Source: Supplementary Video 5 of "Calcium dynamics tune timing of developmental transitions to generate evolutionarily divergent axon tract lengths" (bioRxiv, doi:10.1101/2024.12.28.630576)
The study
The authors grow brain organoids from human and mouse embryonic stem cells, slice them, and place the slices in micropatterned devices where bundles of axons (axon tracts) grow out into a channel. They compare axon growth and calcium activity between species, and test drugs acting on L-type voltage-gated calcium channels.

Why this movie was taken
It is the vehicle control (DMSO, no active drug) for companion movies with an L-type channel blocker or activator. It shows part of an axon tract from a human organoid slice at about day 69 (the related figure says day 70). The axons express the calcium sensor GCaMP7f, delivered by AAV and brighter when calcium rises. Single panel, one focal plane, spinning disk microscope, 1 frame per second; the printed clock runs 0 to 300 s. Colours appear to be a false-colour intensity scale, from dark blue (low) to yellow-white (high). The paper does not identify the round bright objects. Scale bar 10 µm.

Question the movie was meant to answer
Does the calcium signal in these axons change over five minutes without an active drug, and if so where, when and for how long?

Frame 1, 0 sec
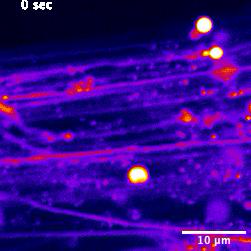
These are axons that neurons in a human brain organoid slice have sent into a channel, where they run side by side as a loose tract. Their cell bodies lie elsewhere, so the signal here comes from axon shafts, swellings and perhaps growth cones. In neurons generally, pumps and exchangers hold resting cytosolic calcium near 100 nM. Depolarization opens voltage-gated channels, including L-type, and the calcium that enters can alter cytoskeletal dynamics and axon growth before being cleared within seconds or longer. With only DMSO present, this recording asks how much calcium activity the axons generate on their own, the baseline for judging an L-type blocker or activator.

At time zero most shafts carry a low, fairly even GCaMP7f signal, consistent with resting calcium. One long axon through the middle of the tract is brighter, as are several swellings, including a spindle-shaped one about 4 µm across that could be a varicosity or a growth cone. A single frame cannot separate higher calcium from more sensor or a thicker process. The round, saturated bodies, 2–3 µm wide, may be axonal blebs or debris from degenerating axons with trapped sensor or high calcium; their identity is unknown. Whether any axon is active must come from change over time.

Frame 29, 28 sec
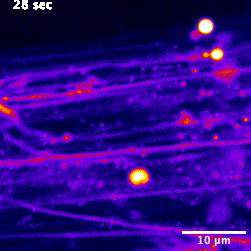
One axon is already firing calcium transients by itself. A faint axon in the lower tract, nearly invisible at rest, brightens along its visible length at 18–20 s, is dark again by 22 s, and brightens once more at 26–28 s, so the frame at 28 s catches it near a peak. Each rise takes one or two seconds, and the axons beside it do not follow. That selectivity over tens of micrometres fits a spike or short burst opening calcium channels along one membrane far better than a focus shift. A second thin axon, running above the long bright one through the swellings at the tract's far end, also brightens weakly at about 11, 19 and 26 s; two of these nearly coincide with the lower axon, so a shared drive is possible.

The long bright axon holds its GCaMP7f level, so higher sensor content, a thicker shaft or steadily higher calcium all remain possible.

The whole tract shifts by about 0.3 µm, and some puncta fade, probably through a small change in position or depth. The spindle-shaped swelling stays put, but growth cones usually advance too slowly for 28 s to rule one out.

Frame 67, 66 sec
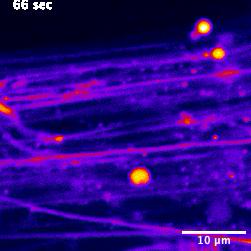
The faint lower axon keeps producing short transients, at about 35, 47 and 65 s, after those at 19 and 28 s. Each lasts about 4 s at half height and the gaps vary, as expected of an axon relaying irregular spikes or short bursts from its neuron. Another thin axon, just below the upper group, lights up with its varicosity at 56–62 s and recovers, independently of the lower one. The long bright axon stays level.

Meanwhile a small swelling between the two main groups slides about 1.2 µm in 38 s, while the axon beside it holds its position. At about 0.03 µm/s it is slower than vesicles and organelles carried by motors, about 0.1–5 µm/s [PMC3264548]; a varicosity carried along its shaft or a small growth cone would fit. From about 62 s the thin shaft running on from this bead brightens along some 6 µm within a few seconds. This looks like a calcium rise in the bead's own axon, though it follows rather than starts the movement, and local depth could contribute.

The round bodies dim while most shafts do not, arguing against uniform bleaching; falling calcium, sensor loss or depth remain open.

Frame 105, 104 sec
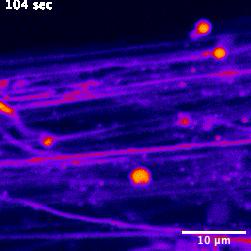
The axon carrying the travelling swelling now holds a prolonged calcium rise. The shaft beyond the bead, which began to brighten at about 62 s, climbs to roughly 1.7 times its earlier level, stays high to about 95 s and then begins to ebb. Steady entry or slow clearance would fit; the short transients elsewhere are quite different.

The bead covers about 1.8 µm in 38 s, 1.1 µm of it in the last 13 s, and rounds up from a teardrop while the process stays attached behind it. It brightens modestly, but its fastest phase comes as the shaft begins to fade, so calcium does not simply set its speed. Cytoskeletal forces or membrane tension probably move a varicosity along the shaft, although a retracting tip is possible.

The faint lower axon keeps firing at about 76, 87, 94 and 102 s, with weaker transients than before. The thin axon below the upper group responds with its varicosity at 71–79 and 90–97 s. Most larger shafts stay level.

The round bodies keep dimming with sharp outlines, which makes defocus less likely. Falling calcium, sensor leak or bleaching could explain it: sealed bodies could not replace bleached sensor, whereas connected shafts could.

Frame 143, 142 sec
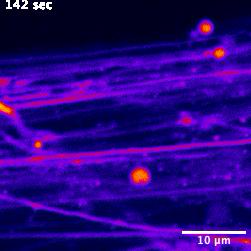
A second faint axon joins the activity in the lower tract. It lies less than 1 µm beside the first over its far half and lights up at about 126 and 137 s, mostly without the first, which gives small transients of its own at about 112 and 132 s. The thin axon through the far swellings brightens at about 110 and 124 s, and one axon at the tract's outer edge flashes for about 2 s at 118 s. So several axons fire independently in the same small field.

The bead moves about another 1.7 µm in 38 s and leaves a dimmer, wedge-shaped swelling at the end of the trailing process. The two become distinct by about 117 s while the bead shrinks, so the original swelling probably divided its contents, although a second varicosity coming into focus would look similar. The bead also veers toward the neighbouring curved axons: a bead on a bending or branching process, or a mobile tip, would fit as well as one sliding along a straight shaft. The shaft's earlier calcium rise is fading as the bead travels on.

The lower oblique axon brightens in a small patch where the faint axon crosses it, so overlap may explain it. The round bodies keep dimming while the middle axon holds steady.

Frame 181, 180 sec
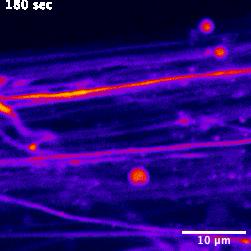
A slow calcium wave sweeps through one axon of the upper tract. GCaMP7f rises first at about 160 s at the end near the spindle-shaped swelling, and the front reaches the opposite edge, nearly 40 µm away, at about 167–168 s. That is roughly 5–6 µm/s, and the signal behind it nearly doubles and stays high at 180 s. A spike would cross this distance within one frame, so electrical firing alone cannot explain the front. In zebrafish motor axons with sodium channels blocked, calcium signals attributed to an internal source travelled at 3–10 µm/s [PMC3869123]. Release from internal stores, passed along the axon, is therefore a good candidate here, perhaps triggered by calcium entry; this recording cannot isolate an L-type share. The middle axon does not join in.

The two faint lower axons respond together or nearly so at about 143, 154 and 162 s, then the second alone near 176 s. The thin axon below the upper group responds at 174–178 s.

A small swelling in the oblique axon runs about 9 µm between 167 and 182 s, near 0.6 µm/s, fast enough for motor-driven cargo, and the shaft's bend moves with it.

The travelling bead slows to under 1 µm in 38 s. The round bodies keep dimming.

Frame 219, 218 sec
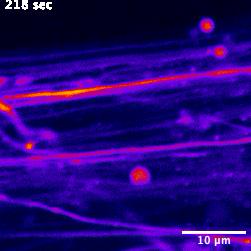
The upper axon sustains its calcium signal long after the wave has passed. GCaMP7f rises slightly further to about 186–193 s, then falls slowly, with roughly 70% of the rise left at 218 s. Fifty seconds of elevation suggests continued release or entry, or slow clearance; jGCaMP7f itself, with a half-decay near 0.3 s in mouse cortex [PMC10060165], would not hold the signal this long.

Other axons respond briefly and at different times. A thin process through the swellings near the tract's far end lights up at about 190 s and fades by 199 s. The thin axon below the upper group and its varicosity respond near 192 s and again at 200–205 s. In the lower tract the second faint axon is active near 185 s and from about 192 to 205 s, and both faint axons brighten together at about 212 s. That last response lasts about 8 s at half height in the first axon, twice as long as its early ones, and is almost gone by 218 s, while the oblique and middle axons hold nearly steady. A longer burst of spikes would fit.

The shaft beyond the travelling bead has returned to its low level, and the bead itself covers only about 0.6 µm in 38 s.

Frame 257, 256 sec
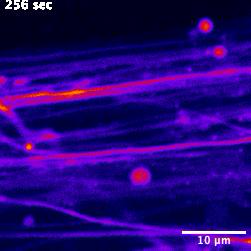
The faint lower axon fires in quicker succession, with peaks at about 222 and 231 s, a smaller one near 238 s and another at about 249 s. At 222 s it acts without its close neighbour; at about 230 s both brighten, and from 239 to 250 s the neighbour stays lit. The two are therefore separate axons whose activity only partly overlaps. The oblique and middle axons beside them stay nearly level, which argues against a depth change. The thin axon below the upper group and its varicosity also respond near 231 s.

The upper axon recovers far more slowly: its signal keeps falling but is still well above rest about 90 s after the wave. Such different durations suggest different calcium sources or clearance in each axon.

From about 238 s the shaft that the bead left behind brightens again along several micrometres, together with the swelling at its end, reaching a plateau by 245 s and staying there. This repeats the prolonged rise that began at 62 s in the same shaft, so a second sustained calcium response is the likeliest reading. A small round body also emerges near the lower axons, so depth may contribute. The bead has essentially stopped and does not move with this rise.

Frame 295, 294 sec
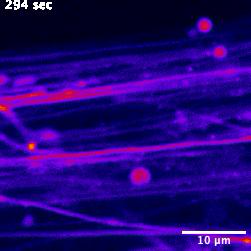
Brief transients continue in the lower tract while the upper axon finishes recovering. The faint lower axon responds at about 259, 273, 282 and 291 s; the 282 s response is the strongest of these. The middle and oblique axons beside it barely change, so irregular spikes or short bursts fit better than repeated focus shifts. The thin axon below the upper group and its varicosity respond at 261–266 s and 273–279 s.

In the upper axon, the half near the spindle-shaped swelling, where the wave began, is back at its earlier level by about 281 s. The opposite end is still raised, but not only through slow clearance: there a shaft beside or overlapping it brightens afresh at about 270–277 s and again at 286–291 s. These are probably separate short responses.

The shaft beyond the swelling that the bead left behind begins to fade after about 278 s, some 40 s after its second rise. The travelling bead backs up by about 0.3–0.4 µm, mostly after 281 s. Elastic recoil or a mobile tip are both possible.

Even without an active drug, then, individual axons show largely asynchronous calcium activity ranging from seconds to minutes, the baseline for the channel drugs.

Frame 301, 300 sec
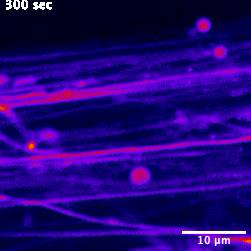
The faint lower axon is responding again as the recording ends. GCaMP7f begins to rise along its shaft at 295–296 s, only a few seconds after the response at 291 s, is clear along most of its visible length by 297–298 s, and is still high at 300 s, so its recovery goes unrecorded. In mouse cortex jGCaMP7f reaches half its response in about 0.13 s [PMC10060165], so a climb over 2–3 s fits a short spike train better than one spike, with calcium entry outpacing clearance. It adds to about two dozen responses in this axon since 19 s, at irregular intervals mostly between 6 and 20 s.

The oblique axon it crosses changes little beyond their overlap, and the middle axon holds steady. The small round body nearby fades over the same seconds, so some local movement in depth may add to this last response, but it cannot explain the repeated transients before it.

The upper axon is now near its level before the wave along most of its length, and the brightness at one end has faded since 291 s. The bead barely moves.

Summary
These human neuron axons run side by side as a tract, and several are spontaneously active. GCaMP7f reports calcium that enters when an axon depolarizes or leaves internal stores, and falls as pumps and exchangers clear it. One faint lower axon gives about two dozen brief transients from 19 s to the end, mostly 6–20 s apart. A close neighbour joins from 126 s, sometimes with it and sometimes alone. A thin axon below the upper group flashes with its varicosity, and another passing through the far swellings responds weakly. One upper axon behaves differently: from about 160 s a calcium wave crosses nearly 40 µm of it at 5–6 µm/s, peaks at 186–193 s and declines over more than a minute. The middle axon stays nearly level. A bead travels about 6 µm, stalls by 256 s and backs up slightly; the shaft behind it has prolonged rises from 62 s and 238 s. The round bodies dim steadily.

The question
Yes: calcium signal changes without an active drug, in several axons, mostly at different times. The faint lower axon responds from the first half minute onward. Its early transients last about 4 s at half height, later ones up to 8 s. The upper axon is low until about 160 s, high at 180 s, lower but raised at 256 s, and near its early level along most of its length by 300 s. The answer is clear for these axons and for the thin axon with the varicosity, and less certain for the bead's shaft, where depth may contribute. One field cannot give a rate for the tract, separate single spikes from bursts at one frame per second, or show L-type dependence.

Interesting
First, the slow wave differs from the short transients. It is far too slow for a spike and close to the 3–10 µm/s of internally sourced calcium signals in zebrafish axons with sodium channels blocked [PMC3869123]. Store release is a good guess, not shown here. Sodium-channel block, store depletion and L-type block would separate the sources.

Second, the bead moved, left a swelling behind and backed up. The first calcium rise in its shaft came after movement had begun, and the second after it had stopped, so calcium does not simply drive it. It could be a tension-driven varicosity or a mobile tip. A membrane label, a microtubule marker and actin or myosin inhibitors would help.

Third, the round bodies dimmed from the first minute onward while the middle axon did not. They may be sealed blebs unable to replace bleached sensor, or they may be losing calcium or sensor. The dimming is clear, the explanation a guess. Varying light dose, photobleaching single bodies, and adding a calcium-insensitive label and a degeneration marker would separate these.

